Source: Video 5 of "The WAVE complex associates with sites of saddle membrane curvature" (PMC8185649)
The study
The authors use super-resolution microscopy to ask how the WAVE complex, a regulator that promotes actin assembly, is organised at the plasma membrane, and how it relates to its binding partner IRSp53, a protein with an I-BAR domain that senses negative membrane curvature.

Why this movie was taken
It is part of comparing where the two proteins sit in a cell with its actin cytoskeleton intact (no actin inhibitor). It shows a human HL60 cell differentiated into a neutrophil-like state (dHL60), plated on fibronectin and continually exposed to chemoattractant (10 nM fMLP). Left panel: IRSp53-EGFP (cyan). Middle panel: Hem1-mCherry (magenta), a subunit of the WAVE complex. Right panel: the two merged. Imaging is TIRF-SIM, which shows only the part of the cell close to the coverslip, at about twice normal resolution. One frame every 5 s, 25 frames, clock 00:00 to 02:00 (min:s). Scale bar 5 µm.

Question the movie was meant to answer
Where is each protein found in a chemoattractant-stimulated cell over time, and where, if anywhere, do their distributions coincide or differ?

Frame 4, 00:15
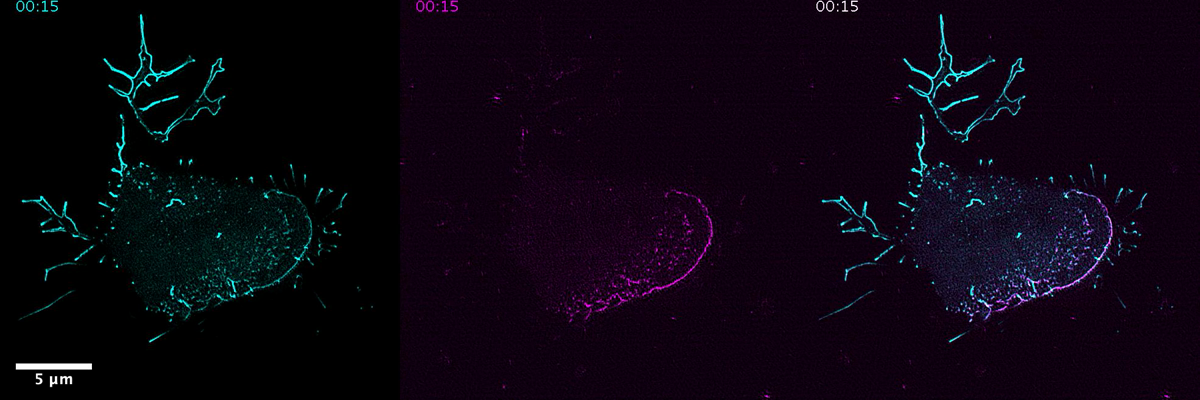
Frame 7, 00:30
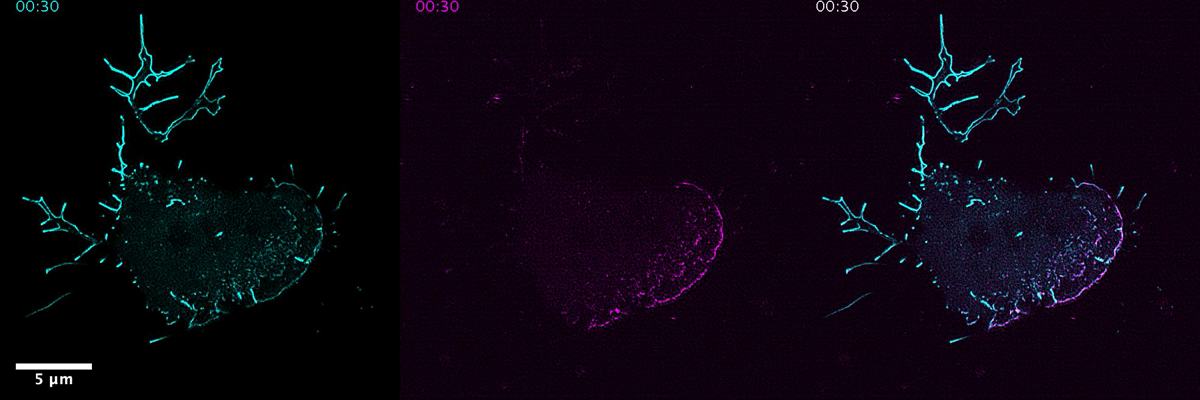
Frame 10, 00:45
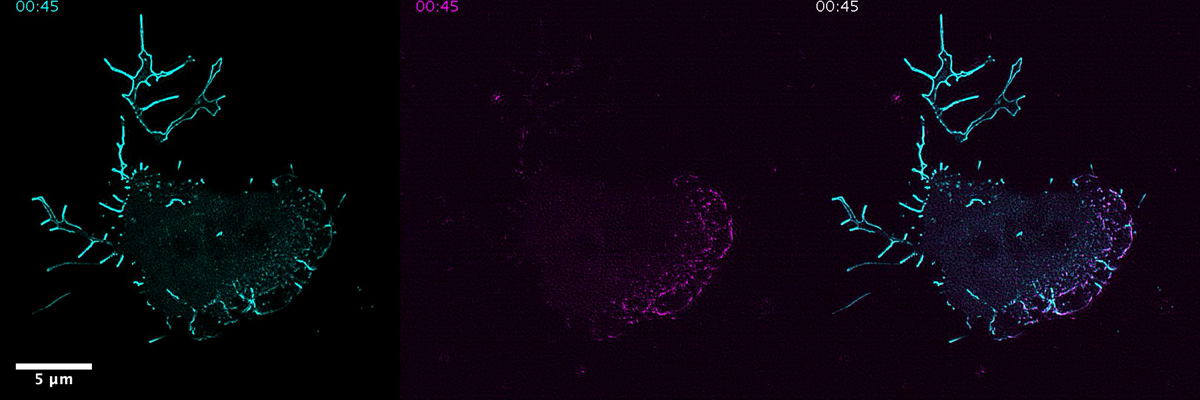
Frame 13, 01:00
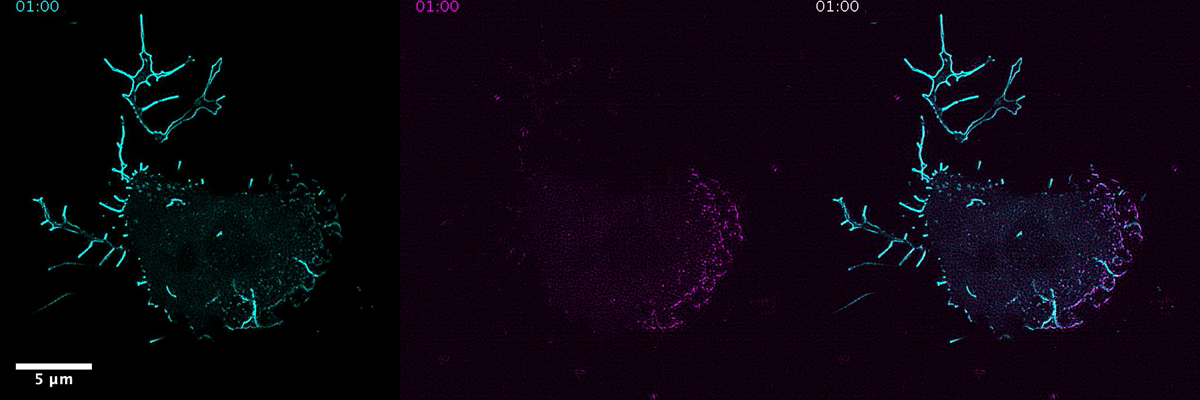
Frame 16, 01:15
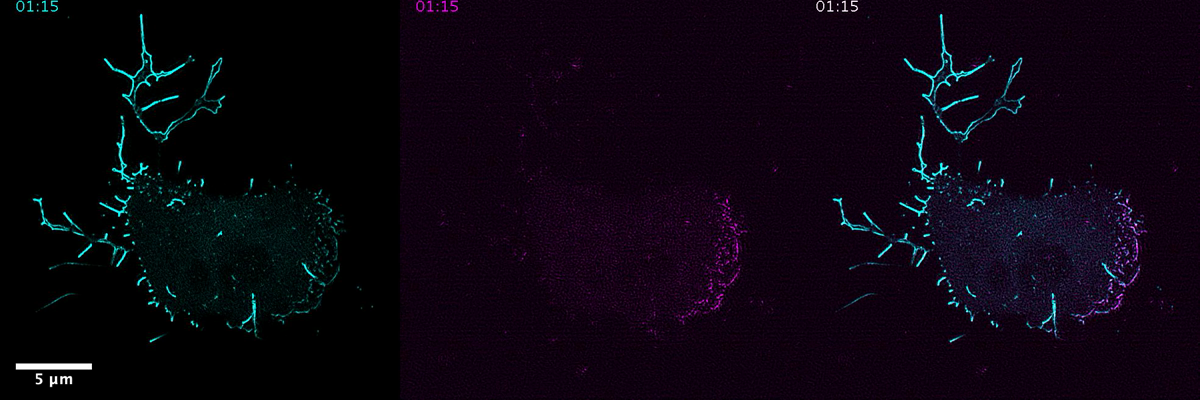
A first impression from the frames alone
A second Hem1 band follows the edge at nearly fixed spacing, then becomes the edge. Seen: Hem1 puncta gather into an inner row by 00:30, move forward at about the speed of the rim, become short arcs by 00:45, and form a smooth arc at the tip by 01:15 as the outer scalloped lobes fade. Known: Hem1 waves propagate on neutrophil ventral membrane. Inference: the front may be renewed by successive WAVE bands separated by a refractory zone. A moving membrane fold or contact line is an alternative, since IRSp53 partly marks the same arcs.

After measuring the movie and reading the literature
Second WAVE line replaces the front locally
In one crawling neutrophil-like cell, a second line of the protrusion regulator WAVE travels forward about 1–1.9 µm behind the front and, in one of five measured stretches, takes over as the visible edge; the zone between the lines darkens, which may mean that the old front lifts off the glass, but this was not tested in that cell.

The untested part first: Video 5 has no membrane dye and no height measurement, so lifting of the front is inferred, not seen. What follows is one cell and one event.

The front starts as one smooth line of WAVE (Hem1) and IRSp53. A second line follows it and both proteins mark it. In 5 of 5 scored sectors the inner track beats a shuffle null (57–72 against null means 41–49), narrowly at 45–55°. Drift is at most 0.6 px. The sectors were chosen because a track could be followed.

The first reader's wording needs trimming. Spacing is nearly constant only at 35–45° (0.95–1.22 µm). At the tip the band is faster than the rim (0.055 against 0.043 µm/s) and the gap closes from about 1.6 to 0.9 µm; on the upper flank it widens. The band takes over as the edge in 1 of 5 sectors, the tip: the rim is lost after frame 15 near 7.2 µm and the inner track reaches 7.24 µm at frame 18. In two sectors the outer track persists; two are unsettled. On the upper flank the inner row was present from the start.

The gap between the lines suggests topography. Its IRSp53 background falls at the tip from 0.67 of the level behind the band to 0.05 by frame 14, and at first declines in all five sectors. Three results go against a simple lift: the signal returns to about 1.0 by frame 17 in 2 of 5 sectors, Hem1 is high in the gap at 25–35° in frames 12–17, and Hem1 background at the tip does not empty. Display clipping also exaggerates the IRSp53 fall.

Video 1, one cell with a membrane dye, helps: the low third of the gap has about 0.3 of interior membrane against 0.8 in matched interior stretches, and kymographs show the edge passing to inner Hem1 lines. Video 9, ARP2-null, shows no clean band by eye. A refractory zone is therefore not required, but excitable waves are not excluded.

The source's Fig. 6B, made from this kind of data, shows no time course; Fig. 1C shows several rows. The nearest paper, Fritz-Laylin 2017, already proposed that each WAVE wave in HL-60 cells is a sheet edge pressed into the TIRF plane and showed WAVE at moving contact lines by RICM. What is left is a two-colour example with spacing, gap time course and one local handover.

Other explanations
1. Successive biochemical waves on flat membrane with a refractory gap: about 15% alone. For: the band is detectable by frames 4–8, before the main fall at the tip in frames 10–14; the gap refills in 2 of 5 sectors; the source text describes an excitable WAVE network. Against: gap loss of IRSp53 background, and of membrane in Video 1. No Rac, actin or photobleaching data, so it cannot be excluded, and it can act together with topography.
2. Passive membrane fold: about 8%. For: both fluorophores mark it. Against: on one Video 1 line the membrane at the inner Hem1 peak is mostly near or below the interior level (47–132 against 97–118), although the rim itself is often brighter. Not testable in Video 5.
3. Through-holes, or a torn front held by filopodial spokes: about 5%. For: black compartments bounded by spokes. Not testable without axial imaging.
4. Artefact (drift, repeats, SIM pattern, chance puncta): about 2%. Against: checks, both channels. The remainder is unassigned.

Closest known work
Nearest, opened: PMC5614560 (Fritz-Laylin 2017). Same: HL-60 cells on fibronectin; WAVE arcs advance along the ventral surface; proposed to be edges of individual sheets pressed into the TIRF plane, with RICM showing WAVE at moving close-contact lines. Left as new: one cell with IRSp53 and Hem1 together, measured rim-to-band spacing, gap time course, and handover in 1 of 5 sectors.
PMC8185649 (source), opened in passages: related rows in Video 1, no succession described there.
Weiner 2007: not found in two searches; known here only through a check.
PMC5762918, PMC3206032: abstracts only, not opened; related cortical or ventral waves.

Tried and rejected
Drift, repeated frames and saturation checked and rejected. Chance alignment rejected by the shuffle null. Uniform fixed spacing rejected. Full replacement of the edge rejected: the outer track persists at 25–45°. Hem1 background as a gap measure set aside as noisy, though it went against the reading. The unmatched minimum of membrane signal in Video 1 is biased low and was replaced by a matched interior control. The backward rim jumps in Video 1 (2, 4 and 4 on three neighbouring lines) are not counted as independent events, since a threshold of 0.35 µm can also catch peak switching.

